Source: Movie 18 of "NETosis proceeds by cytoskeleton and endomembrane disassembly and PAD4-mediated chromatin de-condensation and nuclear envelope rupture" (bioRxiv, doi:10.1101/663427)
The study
The authors film human and mouse blood neutrophils and human neutrophil-like dHL-60 cells (differentiated HL-60) with fluorescent organelle markers after stimulating NETosis, and test the role of the enzyme PAD4.

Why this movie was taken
To follow PAD4 in a living dHL-60 cell treated with 4 µM ionomycin (the "+Ionomycin" label appears when it is added). The cell expresses PAD4-mEmerald and NLS-mCherry, a soluble nucleoplasmic marker used for comparison; DNA is stained with SiR-DNA. Columns, left to right: DIC; PAD4 alone (grey); PAD4 (green) with NLS-mCherry (red), overlap yellow; PAD4 (green) with DNA (blue), overlap cyan. Top row: focal plane at the coverslip (Z = 0 µm); bottom row: 3 µm above. Spinning-disk confocal. The printed clock runs from -14 to 98 min; its zero is a cell event chosen by the authors, not ionomycin addition. The caption says 2 min intervals, but 113 frames over this span suggest about 1 min. Scale bar 10 µm.

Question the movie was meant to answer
Where is PAD4 before and after ionomycin, and does its distribution over time match or differ from that of NLS-mCherry and DNA?

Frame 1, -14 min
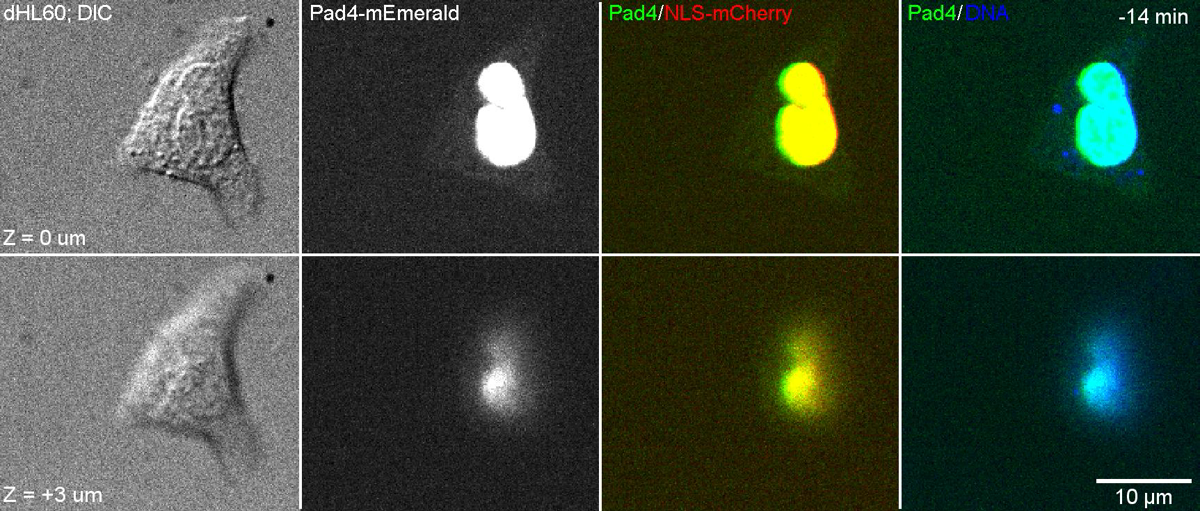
This neutrophil-like dHL-60 cell is resting before stimulation, with its PAD4 stored in an intact nucleus. PAD4 converts arginines, including those on histones, to citrulline; this removes positive charge and is thought to loosen chromatin. It carries its own nuclear localization signal and needs high calcium for activity, so at rest it is probably present but largely inactive. Ionomycin will carry calcium across the membranes and should activate it. The open question is whether PAD4 then stays with chromatin or leaves, and whether it does so along with NLS-mCherry, which import holds in the nucleus and which should escape if the envelope's barrier fails.

No ionomycin label has appeared. The cell is spread and adherent, with a drawn-out, asymmetric shape and granular cytoplasm. PAD4 fills a sharply bounded, two-lobed nucleus, with only a faint haze in the cytoplasm, and matches NLS-mCherry apart from thin edge fringes, probably channel offset. PAD4 also fills DNA-poorer patches, so it is not confined to dense chromatin, but its saturated signal hides any bound fraction. The nucleus lies close to the coverslip, as only blurred signal reaches 3 µm. The few SiR-DNA specks outside it could be mitochondrial DNA or dye trapped in vesicles.

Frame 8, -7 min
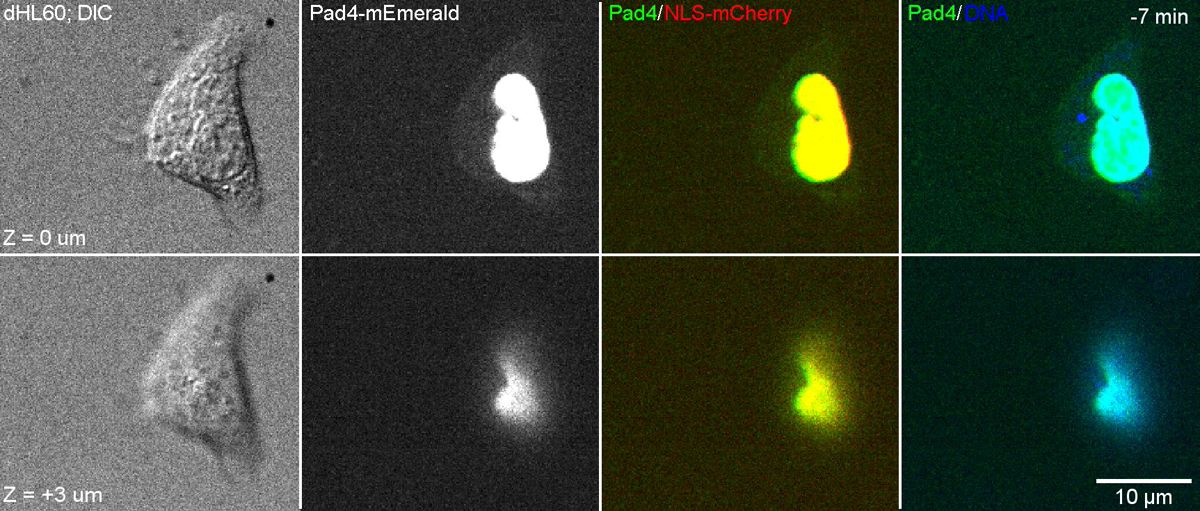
The cell is still unstimulated, since no ionomycin label has appeared, and its living cytoskeleton keeps remodelling it while the nuclear barrier holds. Its broad side draws inward and the lower tail shortens, while thin projections extend and retract along that side within a minute or two. This is probably ordinary actin turnover and actomyosin contraction in an adherent neutrophil-like cell.

The nucleus shifts by about 1-2 µm and its lobes tilt and change outline, as expected of a soft nucleus pushed by the cytoskeleton. The lobes stay joined along one side around a cleft that also shows at 3 µm, so the nucleus is one folded body. A tiny gap in the cleft lacking PAD4 and NLS-mCherry is probably trapped cytoplasm.

PAD4 and NLS-mCherry follow each shape change together and keep a sharp edge, with no steady rise in cytoplasmic PAD4. Movement and nuclear deformation alone therefore do not release PAD4, giving a baseline for ionomycin's effect.

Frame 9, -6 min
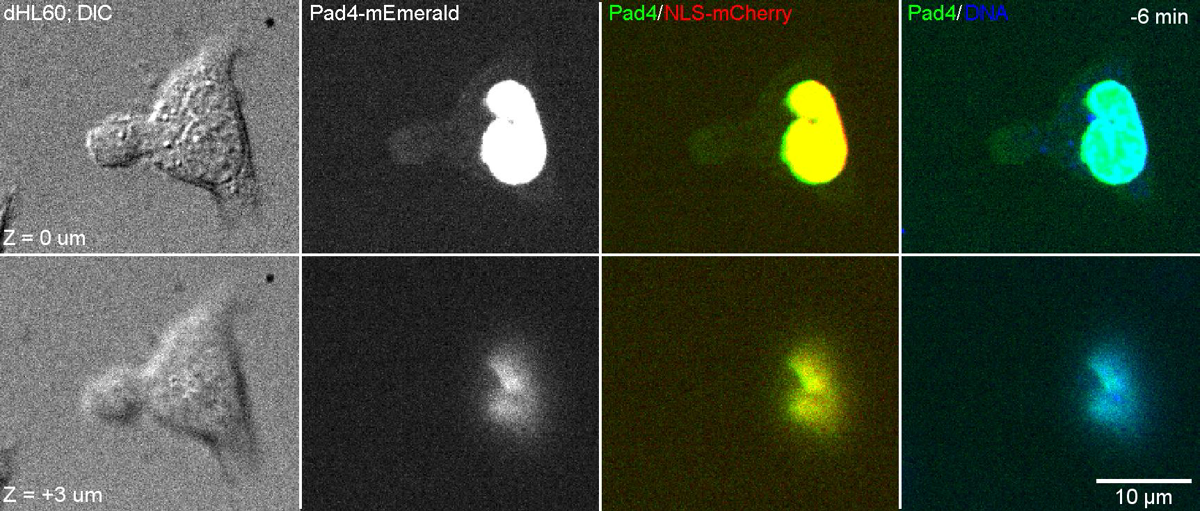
The cell, still without the ionomycin label, pushes out a large protrusion on the side away from its nucleus. Within a minute a rounded lobe about 5 µm across extends some 6-7 µm on a narrower neck. It is present in both focal planes, so it is a thick, cytoplasm-filled bulge rather than a thin lamellipodium. Internal pressure from actomyosin contraction, with the membrane bulging where the cortex is weak, would fit this shape and speed; an actin-driven pseudopod is the alternative, and DIC cannot separate them.

Faint PAD4 fills the lobe, most likely the small cytoplasmic pool carried in with the fluid. Its PAD4-weighted tint hints that less NLS-mCherry accompanies it, though display scaling could do this. A few SiR-DNA specks lie toward the neck.

The nucleus stays in the cell body, its larger lobe slightly broader and nearer the protruding side. PAD4 keeps its sharp nuclear edge alongside NLS-mCherry, so even this abrupt shape change has caused no visible nuclear leak.

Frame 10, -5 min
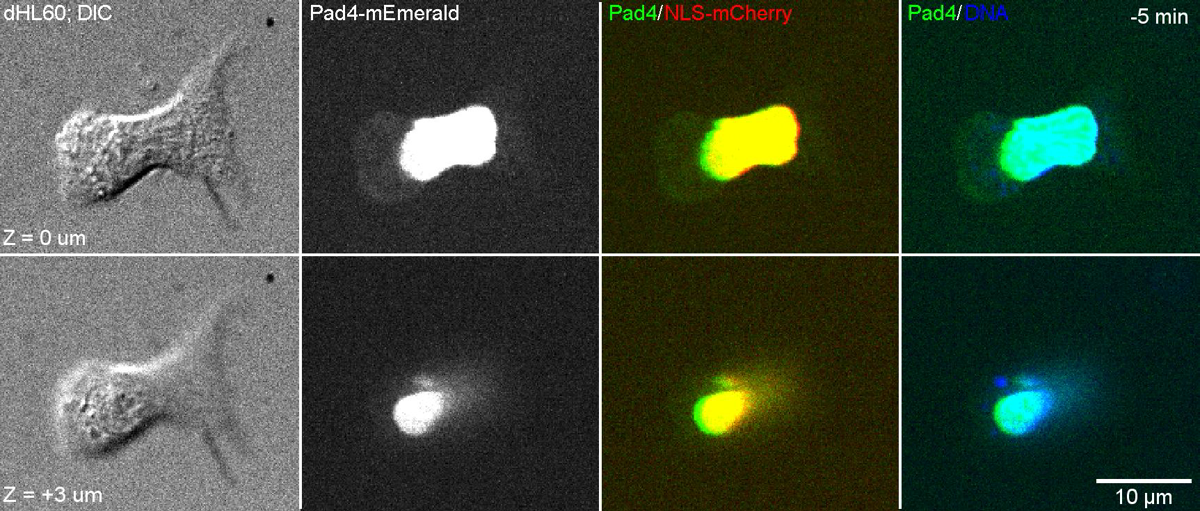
The unstimulated cell is now moving into the protrusion it had just made, and its nucleus travels with it. The lobe widens into a thick, granular front that advances about 3 µm, while the rear thins into drawn-out processes that still seem attached. The lobe was thus the start of a new cell front rather than a passing bulge. Actomyosin contraction behind the nucleus probably pushes it forward, perhaps helped by pulling from the front.

The nucleus shifts roughly 7 µm in a minute and turns its long axis along the direction of travel, with a shallow waist where the cell body narrows. Its leading lobe now reaches 3 µm, so it occupies the taller front.

PAD4 stays within the NLS-mCherry and DNA outline. The PAD4-weighted leading edge most likely reflects movement between channel exposures plus the earlier offset, not escape. Cytoplasmic PAD4 remains faint, so the barrier holds. One SiR-DNA spot beside the raised lobe lacks PAD4, probably dye in a vesicle or mitochondrial DNA.

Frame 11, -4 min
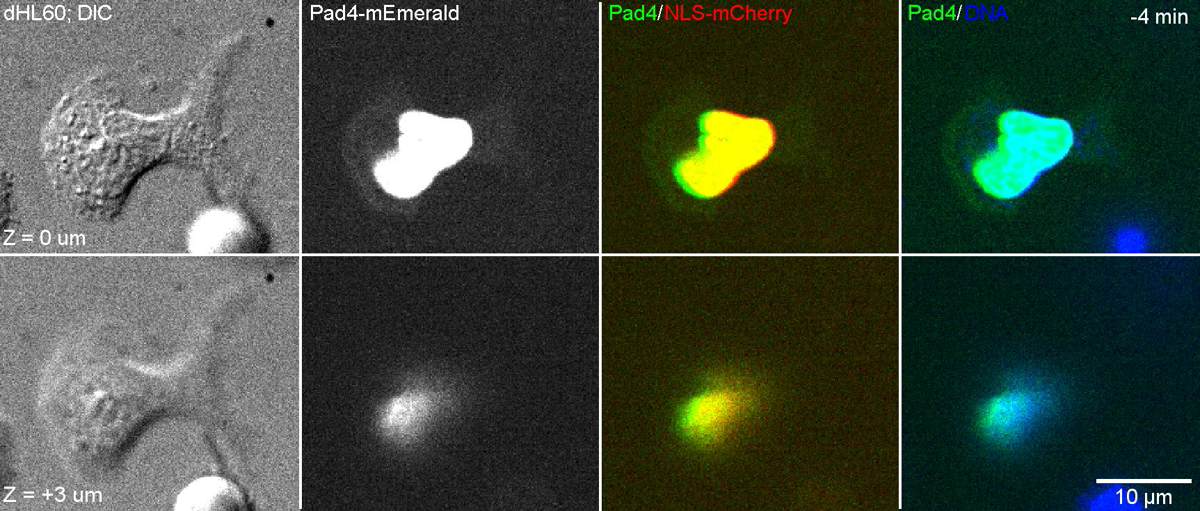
The cell, still without an ionomycin label, is settling its front onto the coverslip. The bulging lobe spreads into a broad, granular front, widening from about 9 to 15 µm but advancing only 1-2 µm. It is probably gaining adhesion through actin-driven spreading, while cytoplasm drains from the rear, which thins but keeps its attached processes.

The nucleus follows by roughly 2-3 µm and bends, reopening a notch between its lobes on the front side. Its raised lobe drops out of sharp focus at 3 µm, so the nucleus has come down or flattened as the front spread.

PAD4 bends with NLS-mCherry and DNA, retaining a sharp edge over faint cytoplasmic signal, so the nuclear barrier still holds. A rounded, SiR-DNA-positive body has arrived beside a rear process. It lacks visible PAD4 or NLS-mCherry and is probably a loosely attached, non-expressing cell rather than DNA released by this one.

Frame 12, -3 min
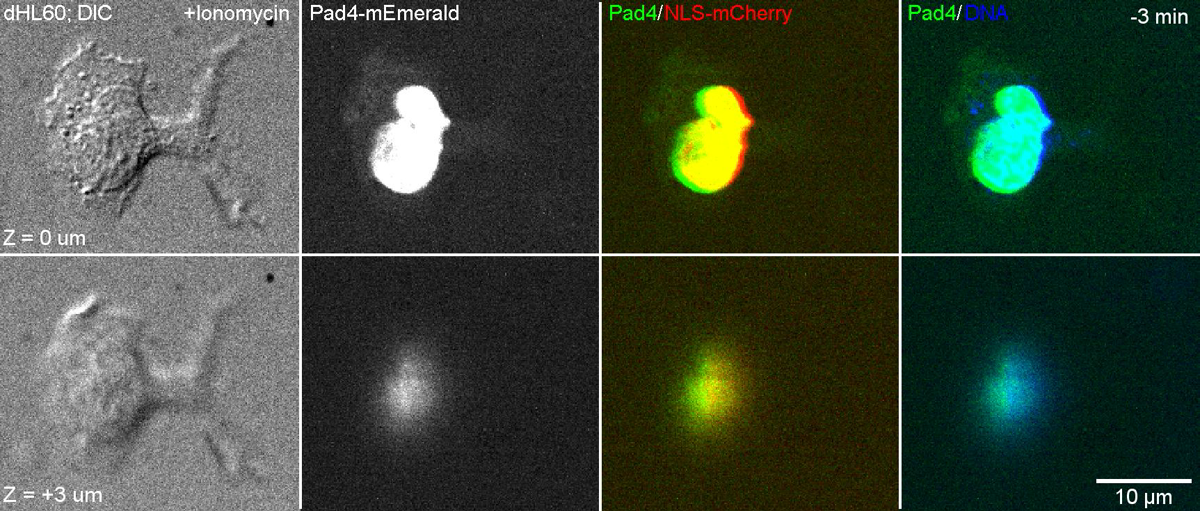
Ionomycin has now been added, and within this first interval the cell changes shape but its nucleus still holds PAD4. Calcium should be starting to enter, though nothing here measures it. The front spreads toward one flank with an irregular edge, where a raised fold at 3 µm suggests membrane ruffling. The rear neck narrows, and one process now looks separated. Calcium could alter actin and adhesion this quickly, but the cell was already migrating and the addition itself may have disturbed it. The neighbouring round cell has gone, probably washed away, which supports its being loosely attached.

The nucleus draws out of the neck and compacts into a small and a large rounded lobe, leaving a short point toward the rear, perhaps pulled by the cytoskeleton. PAD4 follows NLS-mCherry and DNA into this shape. A mottled, less saturated patch in the larger lobe may reflect local thinning or PAD4 redistribution; one frame cannot decide. Faint cytoplasmic PAD4 gathers in the front, without clear evidence of leakage.

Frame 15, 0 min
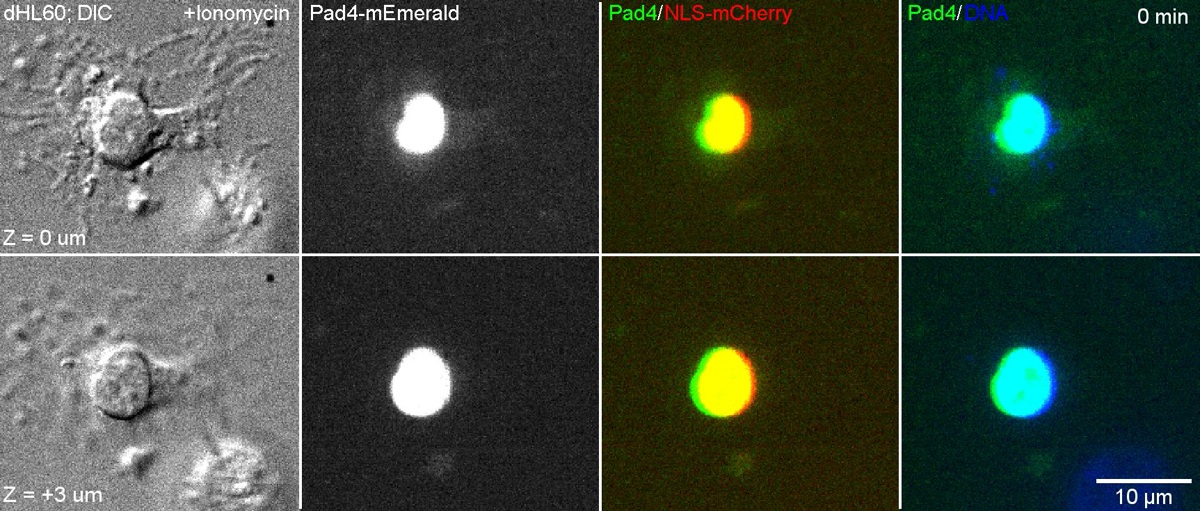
Calcium signalling is now probably dismantling the cell's cortex: the cell gives up its spread shape and begins shedding membrane. It is still spread at -2 min, but by -1 min its body has drawn in around a rising nucleus. At 0 min vesicles and thin strands, possibly membrane tubules or retraction fibres, surround it. This abrupt vesiculation is probably the event that sets the clock's zero. Loss of actin's hold on the membrane would fit, though no actin marker is present.

The nucleus bends at -2 min, then shortens, loses its lobes and becomes a smooth ovoid, in focus at 3 µm. Release from flattening forces and a weakening lamina could both contribute. PAD4's mottled patch disappears with this rounding, favouring local thinning over redistribution.

PAD4 remains concentrated with NLS-mCherry and DNA, so vesiculation begins without visible nuclear release. One shed body carries faint signal, perhaps cytoplasmic PAD4. The blurred SiR-DNA nearby belongs to a newly arrived cell lacking visible PAD4, not to released chromatin.

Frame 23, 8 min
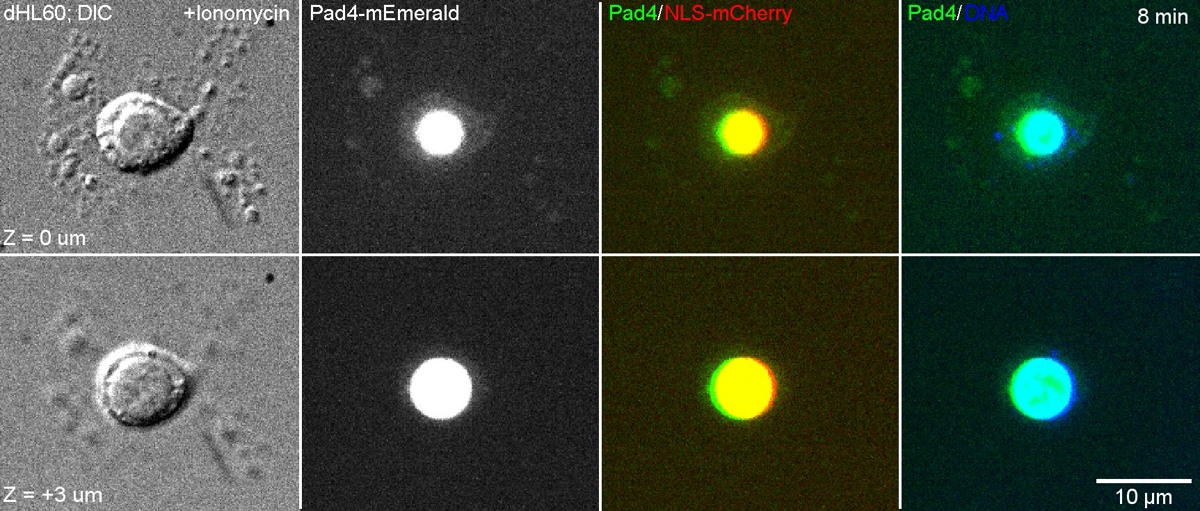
The cell finishes letting go of its spread shape, and its nucleus rounds fully while still holding PAD4. Most shedding is over by about 3 min; the vesicles then largely keep their places, so they are probably stuck to the coverslip. The body stays tapered until 7 min, then within a minute the taper pulls in, leaving a smooth ovoid about 10 µm long. Loss of adhesion and cortical tension would both fit.

The last indentation in the nucleus is gone by 3 min. It becomes a sphere about 6.5 µm wide at 3 µm but narrower at the coverslip, as expected of a nucleus freed from flattening, perhaps with a softened lamina. PAD4-filled, SiR-DNA-poor patches become clearer inside it, perhaps nucleoli or early chromatin rearrangement.

PAD4 and NLS-mCherry remain together within a sharp edge. Faint PAD4 in the cytoplasm and some vesicles shows no steady rise, so the nuclear barrier outlasts vesiculation and rounding. The lobed SiR-DNA nuclei at 1 min belong to a passing cell.

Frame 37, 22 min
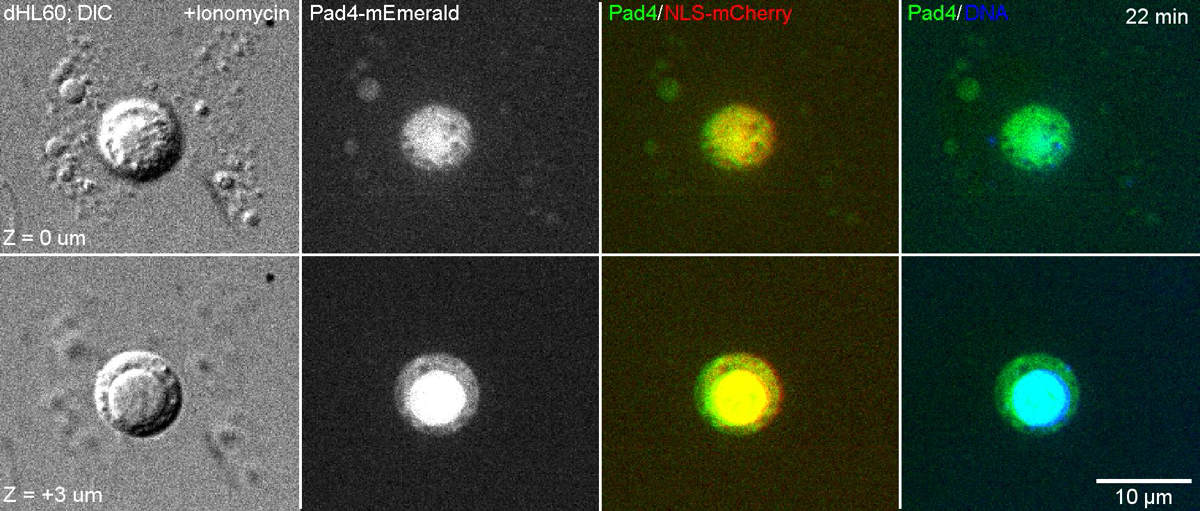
The nuclear barrier is now starting to leak: NLS-mCherry and then PAD4 enter the cytoplasm while DNA stays in the nucleus. The cell becomes a sphere about 9 µm across by 10 min, and its nucleus lifts until only cytoplasm occupies the coverslip plane. NLS-mCherry begins to rise in the cytoplasm at 13 min and levels off by about 17 min. PAD4 follows from 14-15 min and is still climbing at 20-22 min, filling the cytoplasm around rounded, unlabelled organelles.

A barrier that first passes small proteins would fit this order, since PAD4-mEmerald is about 100 kDa and can dimerise; chromatin binding could also delay PAD4. The slow rise suggests increasing permeability, through altered pores or small defects, rather than one large rupture, although failing import could contribute. Both proteins stay brighter in the nucleus, where saturation hides how much has left.

The DNA section at 3 µm narrows from about 6.9 to 6.3 µm and brightens until its SiR-DNA-poor patches fade. That fits compaction rather than early decondensation, although the nucleus rising through the focal plane could contribute. Shed vesicles keep PAD4 without clear NLS-mCherry, consistent with their pinching off before the leak.

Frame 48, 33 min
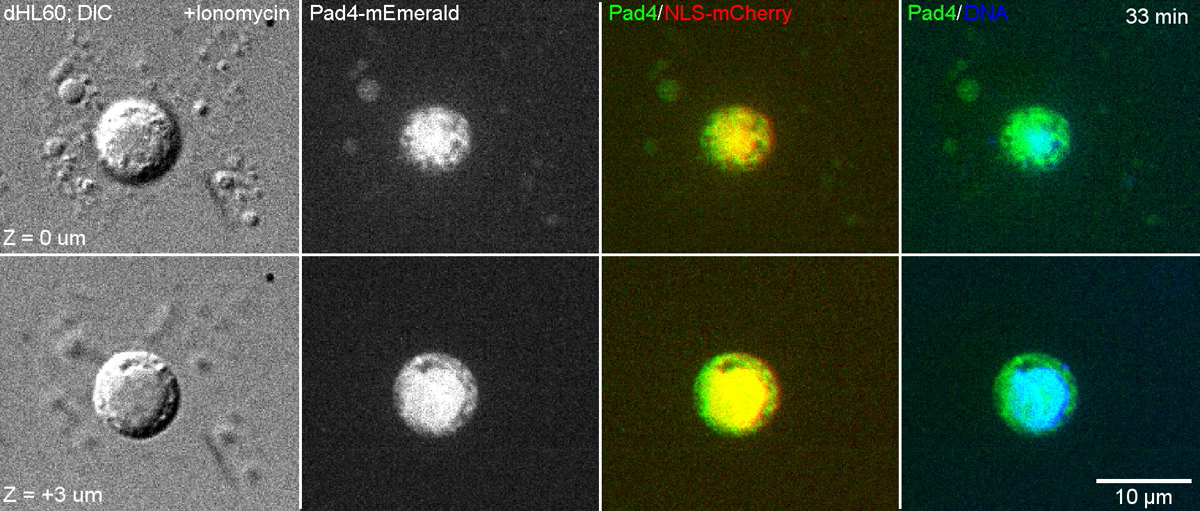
The nucleus now swells abruptly and bulges to one side as its chromatin loosens. Little changes until 24 min. One minute later the DNA section at 3 µm has widened from about 6.2 to 6.7 µm, and the chromatin pushes toward one flank, leaving a notch beside the bulge by 28 min. The crisp nuclear outline in DIC is lost on that same flank, while the cell stays near 9 µm. Chromatin pushing through a local gap in the lamina and envelope would fit; in human neutrophils, lamin B1 ruptures on at least one side as chromatin starts to expand (PMC6138659). PAD4's citrullination may help, but neither it nor the envelope is marked here.

Nuclear PAD4 drops below saturation and its cytoplasmic signal brightens slightly, so more has probably escaped, with swelling adding dilution. PAD4 then remains about 1.7 times brighter over the DNA. NLS-mCherry does not rise further in the cytoplasm; its nuclear signal stays near saturation, at least twice the cytoplasmic level, and dips in the same patches as SiR-DNA. Its basic tag may therefore hold some on chromatin, or some import may persist. DNA remains largely gathered, and the plasma membrane has not visibly opened to protein.

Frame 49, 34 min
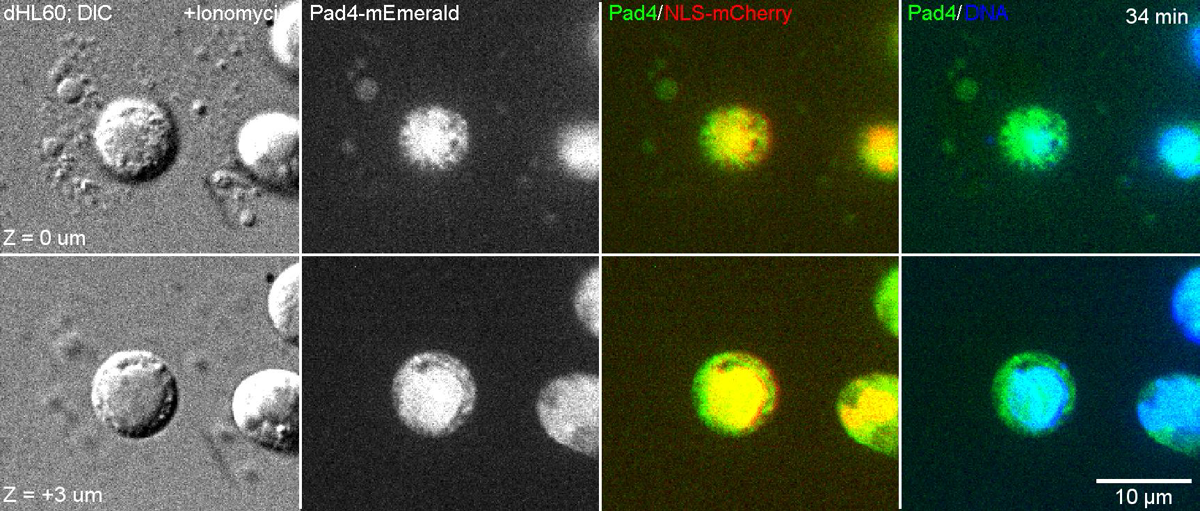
The followed cell holds steady after its abrupt nuclear swelling: over this minute its nucleus stays about 7 µm across inside a cell of about 9 µm. PAD4 remains in both nucleus and cytoplasm, still outlining the same unlabelled organelles near the rim, while DNA stays gathered at the centre. So the barrier failure has not yet led to chromatin spilling through the cytoplasm, and the plasma membrane still retains PAD4 and NLS-mCherry.

The large new signals belong to two rounded cells that drift in beside it, blurred at the coverslip and so probably loosely attached. They are not released DNA. Both contain PAD4, and in the lower one SiR-DNA fills most of the visible cell, with PAD4 also in the remaining cytoplasm. That resembles the followed cell's state, perhaps with its nucleus further expanded, but their histories are unseen. Their differing PAD4-to-NLS-mCherry balance could simply reflect expression, and motion between exposures blurs fine comparison.

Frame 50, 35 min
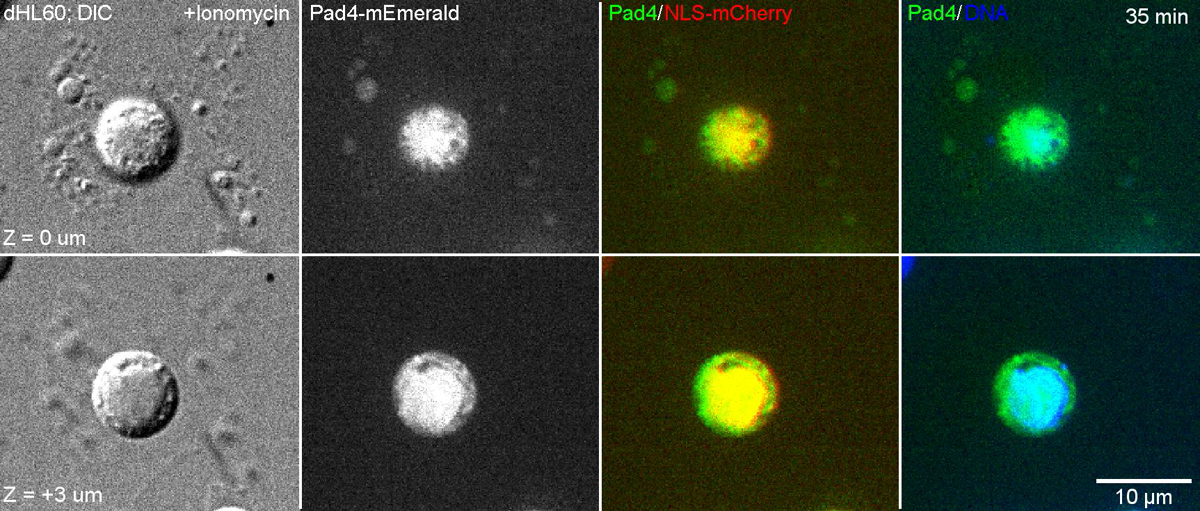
The followed cell does not visibly change over this minute, so the state after the nuclear barrier failed is a plateau lasting minutes rather than a brief step before chromatin spills out. DNA stays gathered in a nucleus about 7 µm across at 3 µm. PAD4 still fills both nucleus and cytoplasm, somewhat brighter over the DNA. Residual chromatin binding could explain that, but so could organelles taking up space in the thin cytoplasm. The DNA-weighted rim along one flank of the nucleus persists, and NLS-mCherry is offset toward the same side, so it is probably channel misalignment rather than chromatin stripped of PAD4.

The two neighbouring cells have drifted away within the minute, confirming that they were barely attached. The followed cell and its shed vesicles keep their places, so the cell retains some hold on the coverslip despite rounding. Its sharp PAD4 edge shows that the plasma membrane still contains the released protein.

